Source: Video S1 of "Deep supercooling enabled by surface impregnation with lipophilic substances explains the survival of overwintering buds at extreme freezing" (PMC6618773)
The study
The authors expose twigs of green alder (Alnus alnobetula) to controlled cooling and use infrared imaging, thermal analysis, water potential measurements and cryomicroscopy to study how vegetative buds behave at freezing temperatures and how they survive winter.

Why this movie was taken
It is the close-up example of infrared differential thermal analysis. It films one longitudinally sectioned shoot bearing a vegetative lateral bud, with the adjoining stem, cooled at 4 K/h in a laboratory freezer. There is no dye or genetic marker: grey level shows temperature change, and whitening indicates heat released by freezing. There is a single image area at the left of the frame; the rest is black. No labels, clock or scale bar are printed, so the positions of bud and stem are not marked; frame interval and playback speed are not known. The identification rests on the file order and the text.

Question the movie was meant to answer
Where in the bud and adjoining stem, if anywhere, does freezing appear during cooling, and how does any signal change in position and extent over time?

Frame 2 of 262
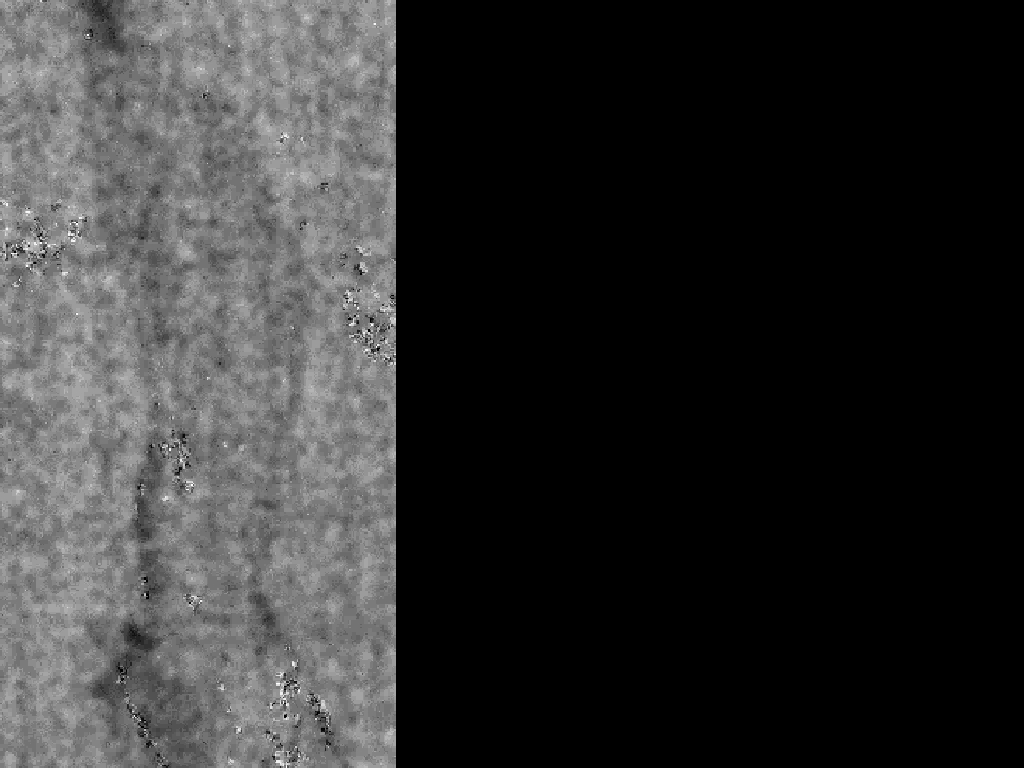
A vegetative lateral bud of green alder packs next season's shoot, a small apical meristem and embryonic leaves, inside protective scales, and its vascular tissue joins that of the stem. In winter-hardy woody plants generally, ice usually starts in the stem's apoplast, in the vessels and cell walls, and spreads quickly through the xylem. Bud tissues may then freeze along with the stem, stay supercooled behind a structural or thermal barrier to ice, or lose water to ice forming elsewhere. That last route dehydrates the cells but spares them lethal ice inside. Cooling this sectioned shoot at 4 K/h tests which of these happens, because water releases heat as it crystallises and each freezing event should whiten the tissue where it occurs.

At this moment the shoot shows no sign of freezing: no coherent whitening fills any part of it, and the scattered bright and dark specks look like detector noise. Its tissues barely differ from the background, with faint darker margins tracing a long body that probably includes bud and stem, though the boundary between them can't be placed yet. The tissue water is therefore probably still liquid and perhaps supercooled, but an earlier freezing event whose heat has already dissipated would look the same.

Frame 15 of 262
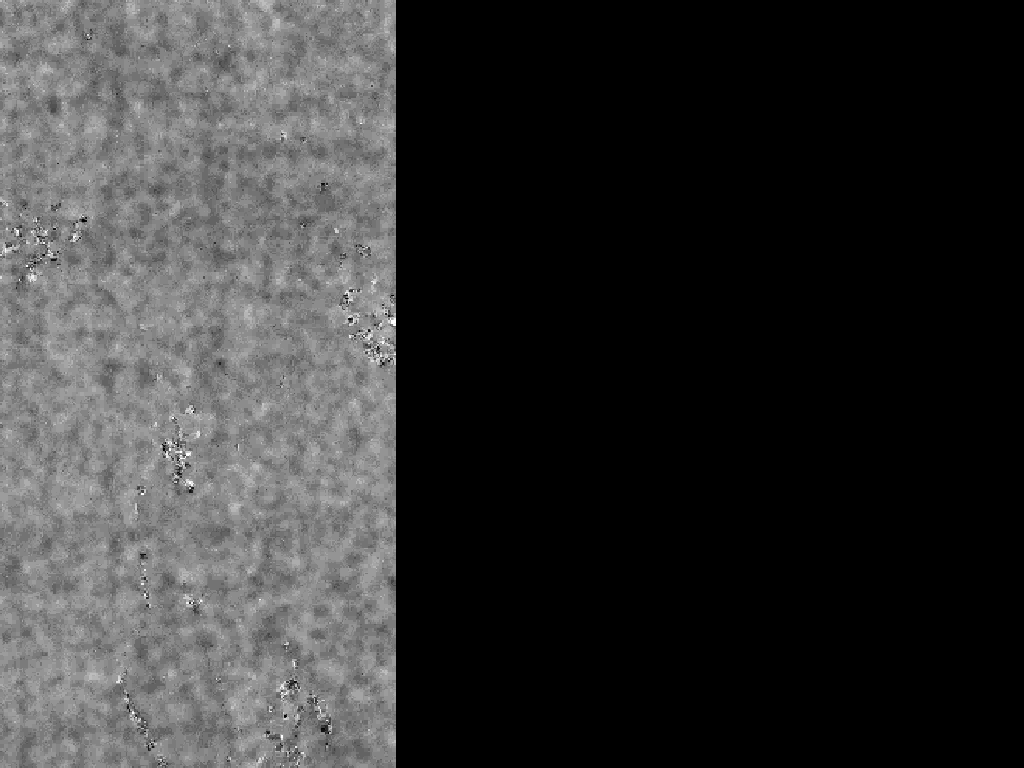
The shoot still gives no sign of ice forming: no patch of tissue has whitened. The darker margins that outlined it earlier have faded, so bud and stem now differ little in temperature from their surroundings. The earlier darkening was probably a small difference in cooling along the edges, where thin tissue holds little heat and follows the freezer air quickly. It needn't reflect any change in the water inside. Because the picture stood still until this frame, the movie shows only that the margins recovered, not how fast.

An even thermal state like this fits tissue water that is still liquid and losing only sensible heat. It can't prove that, because slow freezing, with water trickling out of cells to ice elsewhere, could release heat too gradually to stand out. The bright and dark specks keep nearly the same positions, some in lines, so they are probably a fixed image artefact rather than the random noise suggested earlier, and not small freezing events.

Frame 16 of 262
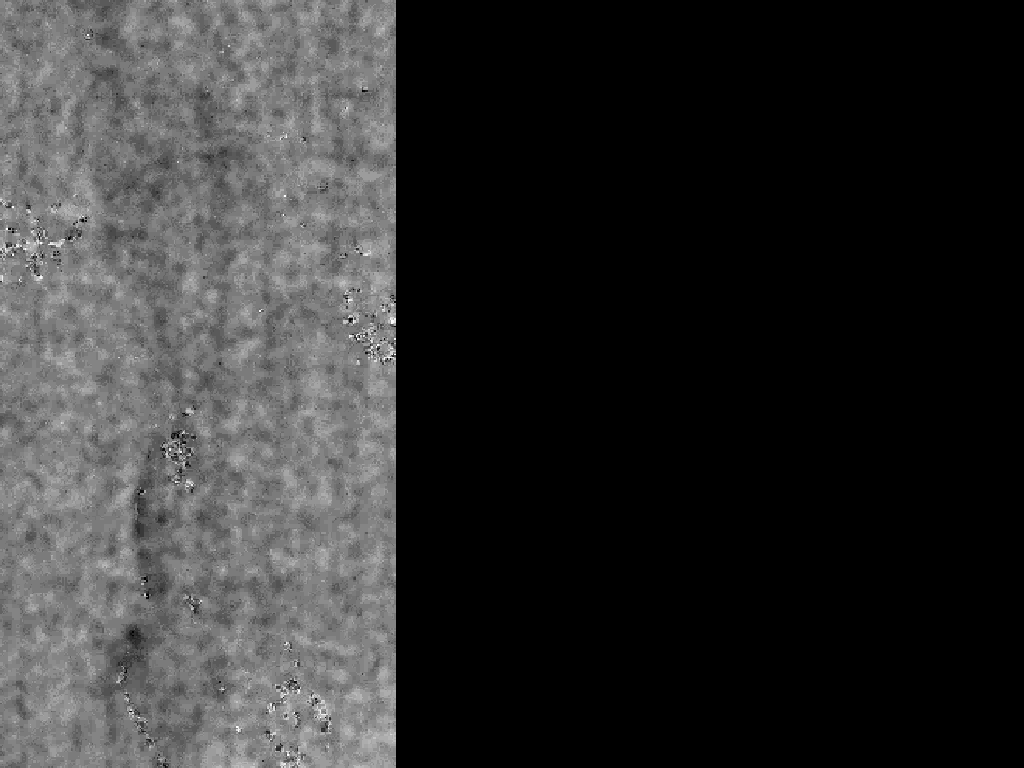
The shoot still shows no freezing. One flank has instead cooled slightly faster than its surroundings, the opposite of what crystallising water would do. A narrow dark margin has returned along that side within a single frame, with a darker spot near its lower end and a fainter shadow further up, while no tissue has whitened.

The thin edge tissue probably responded to a small pulse of colder freezer air, since it stores less heat than the thicker interior. Evaporation from the cut surface could also cool it. Cooling after an exotherm would look similar, but no whitening came before it in the previous frame. The earlier note treated this edge darkening as a brief, one-off difference; its return suggests that it fluctuates, so the even state seen a frame ago says little about the tissue water. That water is probably still liquid, though slow freezing remains possible.

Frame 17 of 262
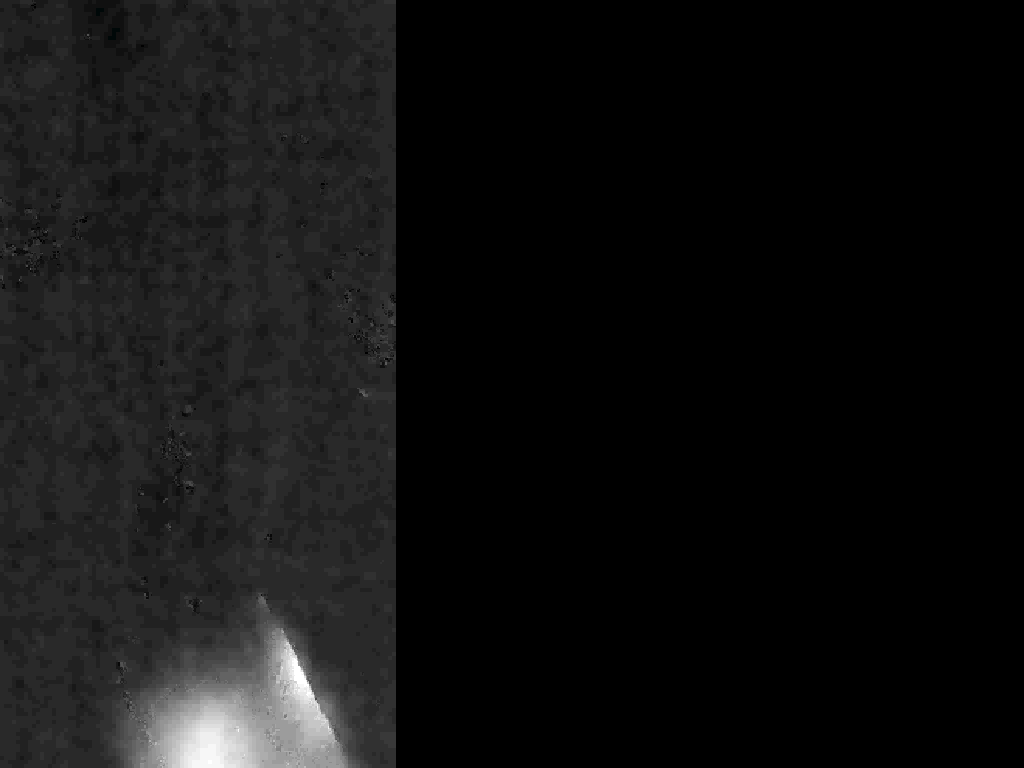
Water at the lower end of the shoot has begun to freeze. Strong whitening, absent one frame ago, now fills that end, so ice formed fast enough to release heat faster than the tissue could lose it. This water was therefore probably liquid and supercooled until now, which weakens the earlier alternative that this region had already frozen.

The heat has two centres: a broad glow in the interior, brightest where the tissue leaves the view, and a sharp-edged band along one flank that tapers furthest up the shoot. This tissue is probably stem, with ice arriving from below through xylem vessels and cell walls, but one frame can't show direction. The diffuse halo is probably conducted heat, so ice may occupy less tissue than the glow.

The upper tissue, which probably includes the bud, shows no exotherm. Its overall darkening fits a rescaled grey range, not sudden cooling, and that could hide weak freezing there.

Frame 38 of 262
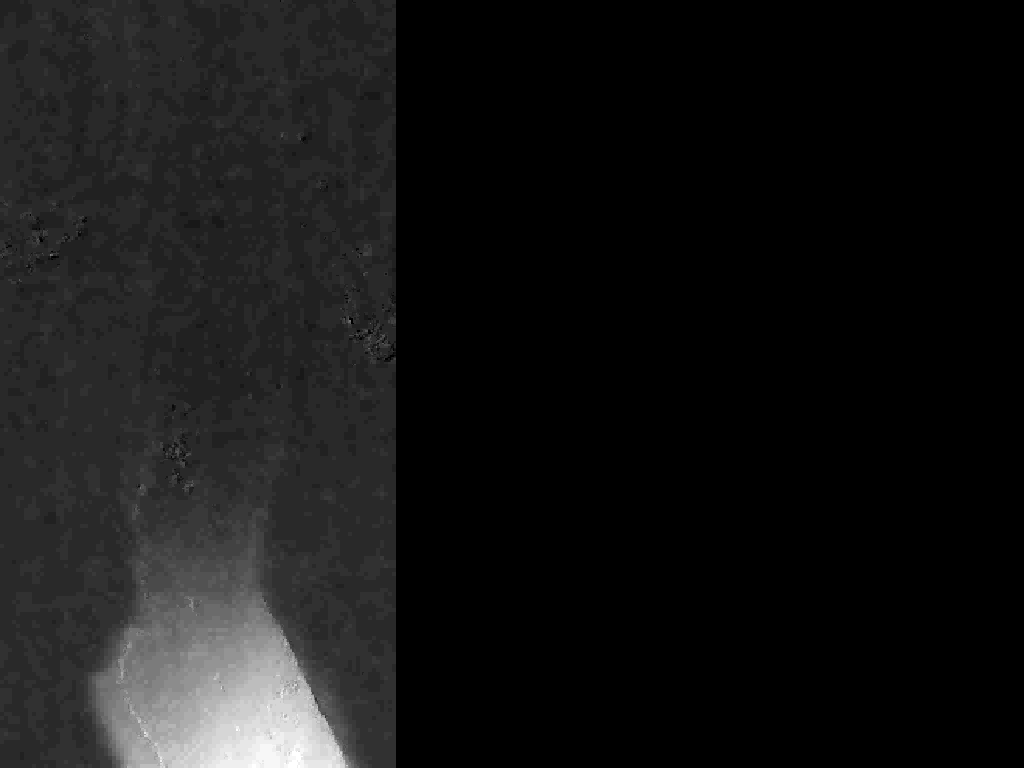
Heat from the freezing now fills the wide lower tissue, probably the stem at the node, but only part of that tissue warmed as suddenly as freezing water should. The lower interior and the bright flank reached nearly full warmth at once, and their two centres had merged one frame after they appeared, fitting rapid ice spread through connected xylem, bark and cell walls. The opposite flank and the shoulder warmed step by step over about twenty frames, the flank to roughly 40% of the bright flank's peak. Conducted heat could do this, as could slower freezing there, so the warm area may be wider than the ice. The bright flank has meanwhile lost about a third of its warmth.

Beyond the shoulder, where the shoot narrows to the probable bud base, a faint glow crept upward and kept slowing, its reach growing roughly with the square root of the number of frames. If frames are evenly spaced, that fits conduction better than an ice front running steadily through vessels. Ice may therefore have stopped near the bud base, as it did below the bud in 33 of 37 temperate woody species (PMC6521125). Slightly brighter flanks there could be conducted warmth or weak freezing in the scale bases, which follows shoot freezing in Norway spruce buds (PMC5725666). The tissue farther up shows no exotherm and is probably supercooled.

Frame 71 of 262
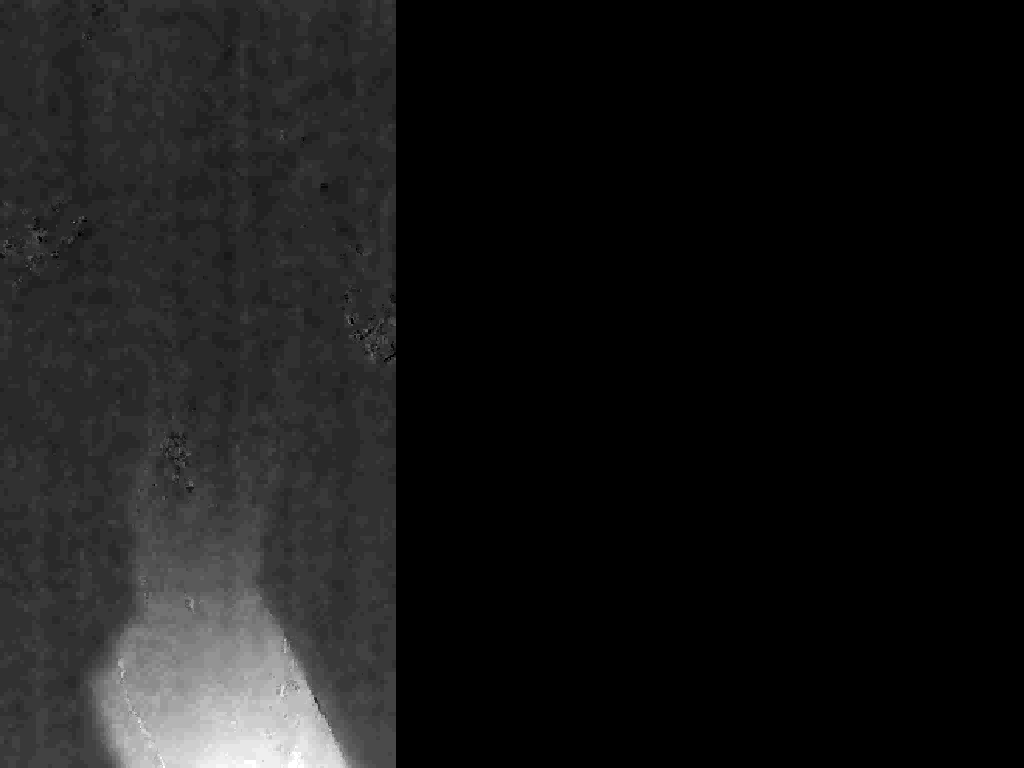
The stem is losing the heat of its first freezing, while the bud side shows no exotherm of its own. The bright flank has given up about a quarter of its remaining warmth and the lower core about a seventh, more than the picture suggests, because the grey range stretches as the shoot cools. The warmest tissue is now the interior at the lower end. That fits edges losing heat to the freezer air while the thicker core cools more slowly; water there may still be crystallising, though stored heat could suffice.

Beyond the shoulder, the tissue nearest the stem has stopped warming and begun to cool, while the weak glow reaches a little farther up, fading smoothly with distance. Heat diffusing from a cooling stem would do this; new ice in the bud base would have brightened it locally. The brightness step at the shoulder has stayed in place, which suggests that ice has been held near the bud base. The flanks there brightened and dimmed during this interval without any lasting rise, which gives no support to freezing in the scales. Very slow freezing in the bud could still go undetected.

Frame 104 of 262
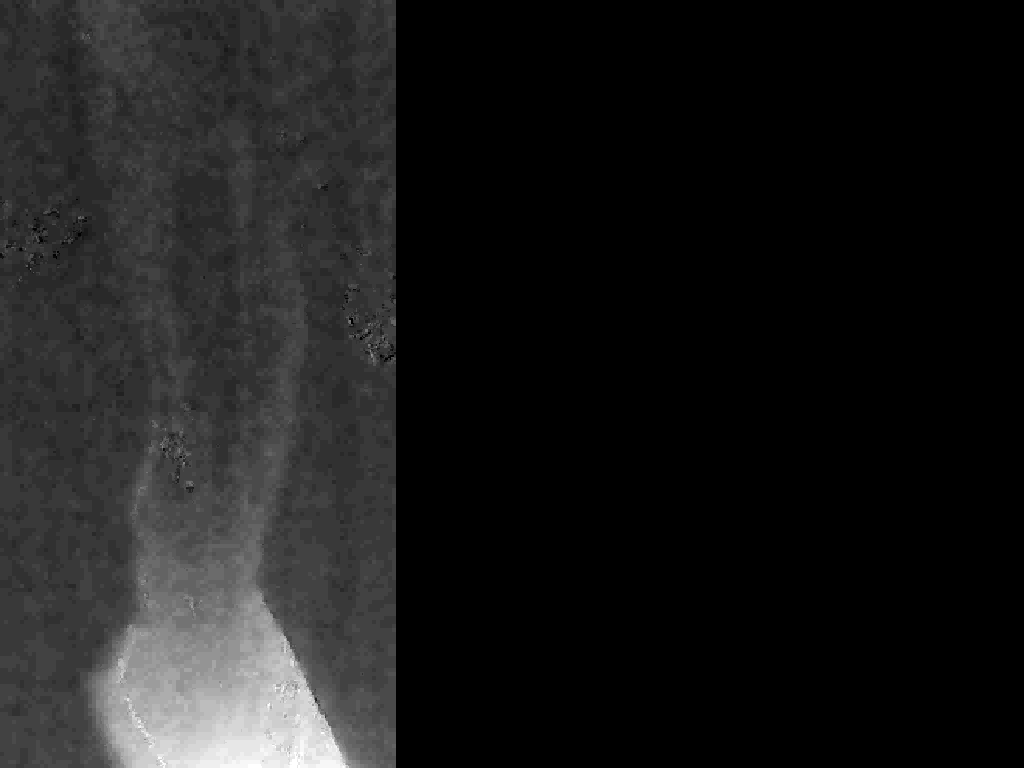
The bud's interior still shows no exotherm, while its outer tissue, probably the scales, has warmed slightly along both flanks. These faint bands rise from the shoulder and spread apart higher up, enclosing a dark core where the embryonic shoot probably lies, so that core is probably still supercooled.

The flanks brightened weakly, faded to a low near frame 90 and then brightened again, farther up than before. A single ice front should not retreat like that, so thin scales more likely followed small swings in freezer air temperature, as the earlier dark margins did. The warm patch near the top is continuous with one flank band, so it is probably part of the bud's tip or another thin part touching it, and its warming fits the same cause. Slow freezing in the scales remains possible, and would gain support if the bands now persist.

The stem has cooled a little further, by about a seventh since frame 71, its warmest tissue still at the lower end. The brightness step at the shoulder has softened slightly as the bud base warmed along with the flanks, but no strong front crossed it, so ice still appears to be held there.

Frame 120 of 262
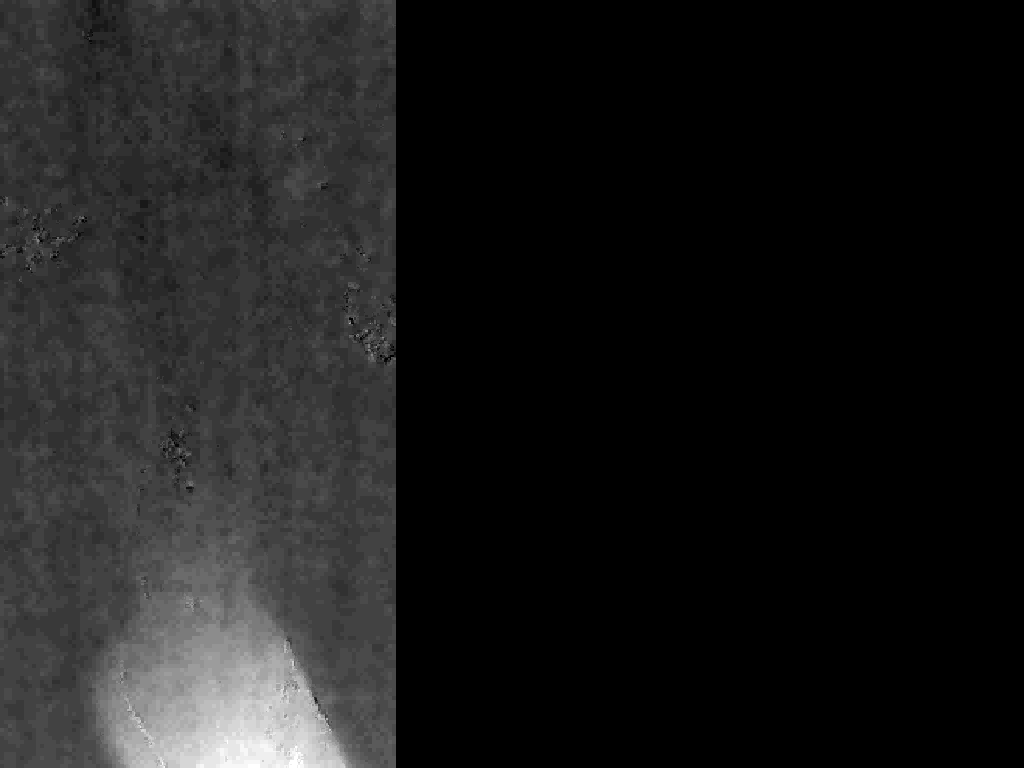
The bud's scales have lost their slight warmth while its interior still shows no exotherm, so this brief warmth was probably not ice forming in them. Both flank bands faded over about ten frames, and the patch near the top faded with them and turned slightly dark. Such a shared reversal fits a swing in freezer air temperature felt first by thin tissue, and it weakens the slow-freezing alternative, which predicted persistent bands. It doesn't show whether the scales hold ice: in Norway spruce the scale bases freeze just after the shoot, separately from the primordium (PMC5725666).

The stem is cooling from its margins and its upper end, leaving the warmest tissue in the core at the lower end. Most of its readily freezable water has probably crystallised, with residual freezing or stored heat keeping the core warm.

The bud base has cooled with the flanks, and warmth still fades smoothly into it from the stem, as expected from conduction. The step at the shoulder looks blurred, but the whole picture has turned grainy, so this says little about where ice ends. An ice barrier near the bud base remains plausible, but its position is uncertain.

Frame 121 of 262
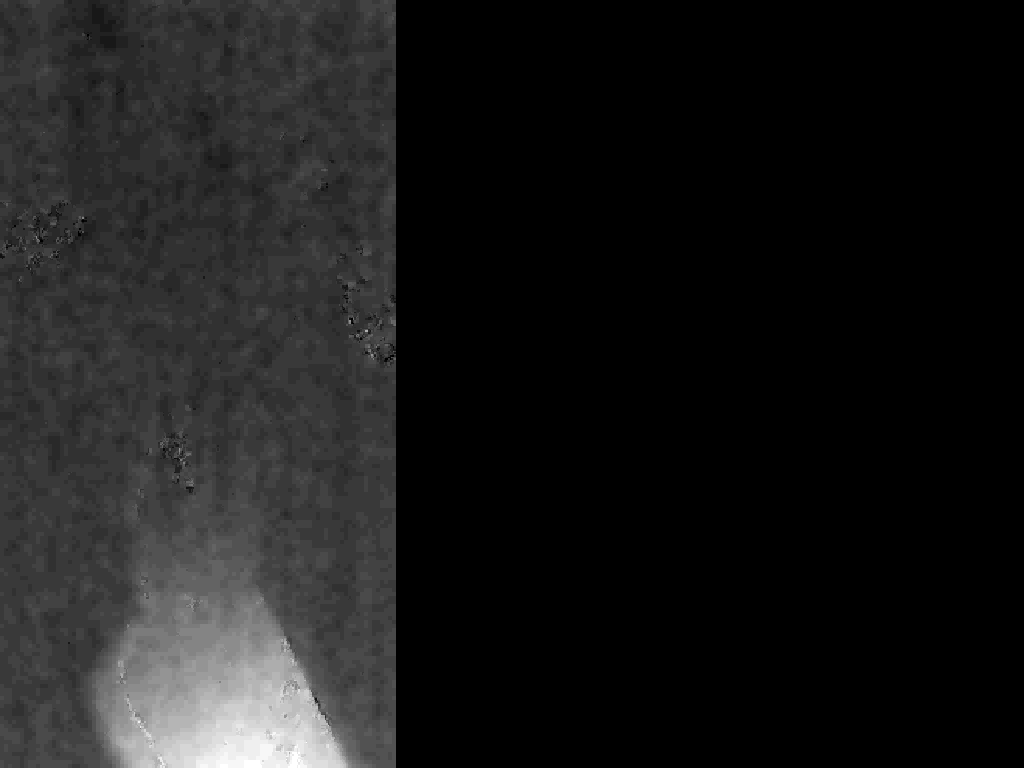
The shoot shows no new freezing over this single frame: the stem still holds its heat in the core at the lower end, and no exotherm appears in the bud's interior. The shoulder and the margins of the upper stem and bud base are better defined again, but the empty background changed abruptly too. The movie refreshes its whole picture like this every fifteen frames, so the sharper margins are mostly an image effect and not ice entering the scales or tissue warming.

What the clearer picture does show is that warmth still fades gradually from the shoulder into the bud base, with a modest step at the shoulder itself. This continues to favour conduction from the frozen stem, with ice held somewhere near the bud base. The bud's core is probably still supercooled, though slow loss of water to ice elsewhere would be invisible here; in Norway spruce buds that outflow could not be detected by the same imaging method (PMC5725666).

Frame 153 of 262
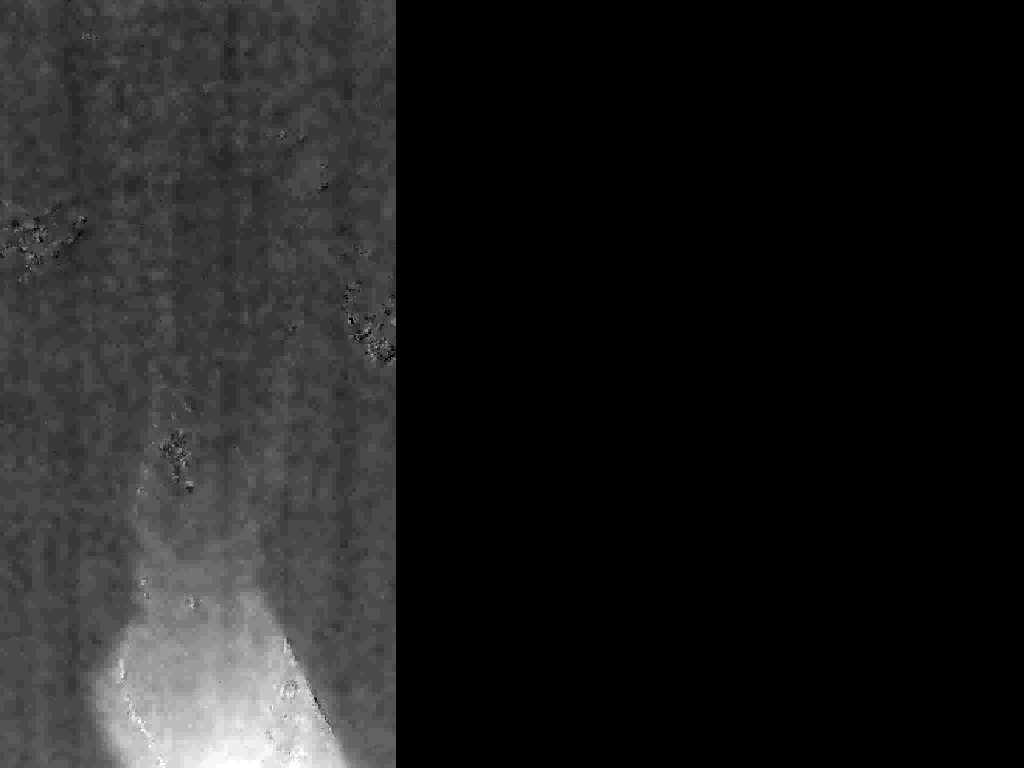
The bud's core still shows no exotherm, while its outer tissue has gone through another brief warming and cooling relative to its surroundings. Both flanks, probably scales, brightened together well above the shoulder, faded almost completely, and have now partly returned. Ice crystallising would not repeatedly reverse like this, so thin scales are probably following swings in freezer air. These swings would mask weak heat release, so the scales could hold ice already.

The slightly warmer tissue now outlines a cup: faint bands curve inward from both flanks and meet across the bud base, beneath a darker, rounded core. That core is probably the embryonic shoot, its leaves still supercooled, and the cup may mark where scales and bud axis meet below it. In Norway spruce a bowl-shaped barrier tissue of dense, thick-walled cells surrounds the primordium (PMC5725666), but warmth alone can't show whether this cup is such a barrier.

The stem's lower core remains warmest, yet its excess warmth has fallen by about two fifths since frame 38, masked on screen by the stretching grey range. Such slow cooling could reflect stored heat, residual freezing or both.

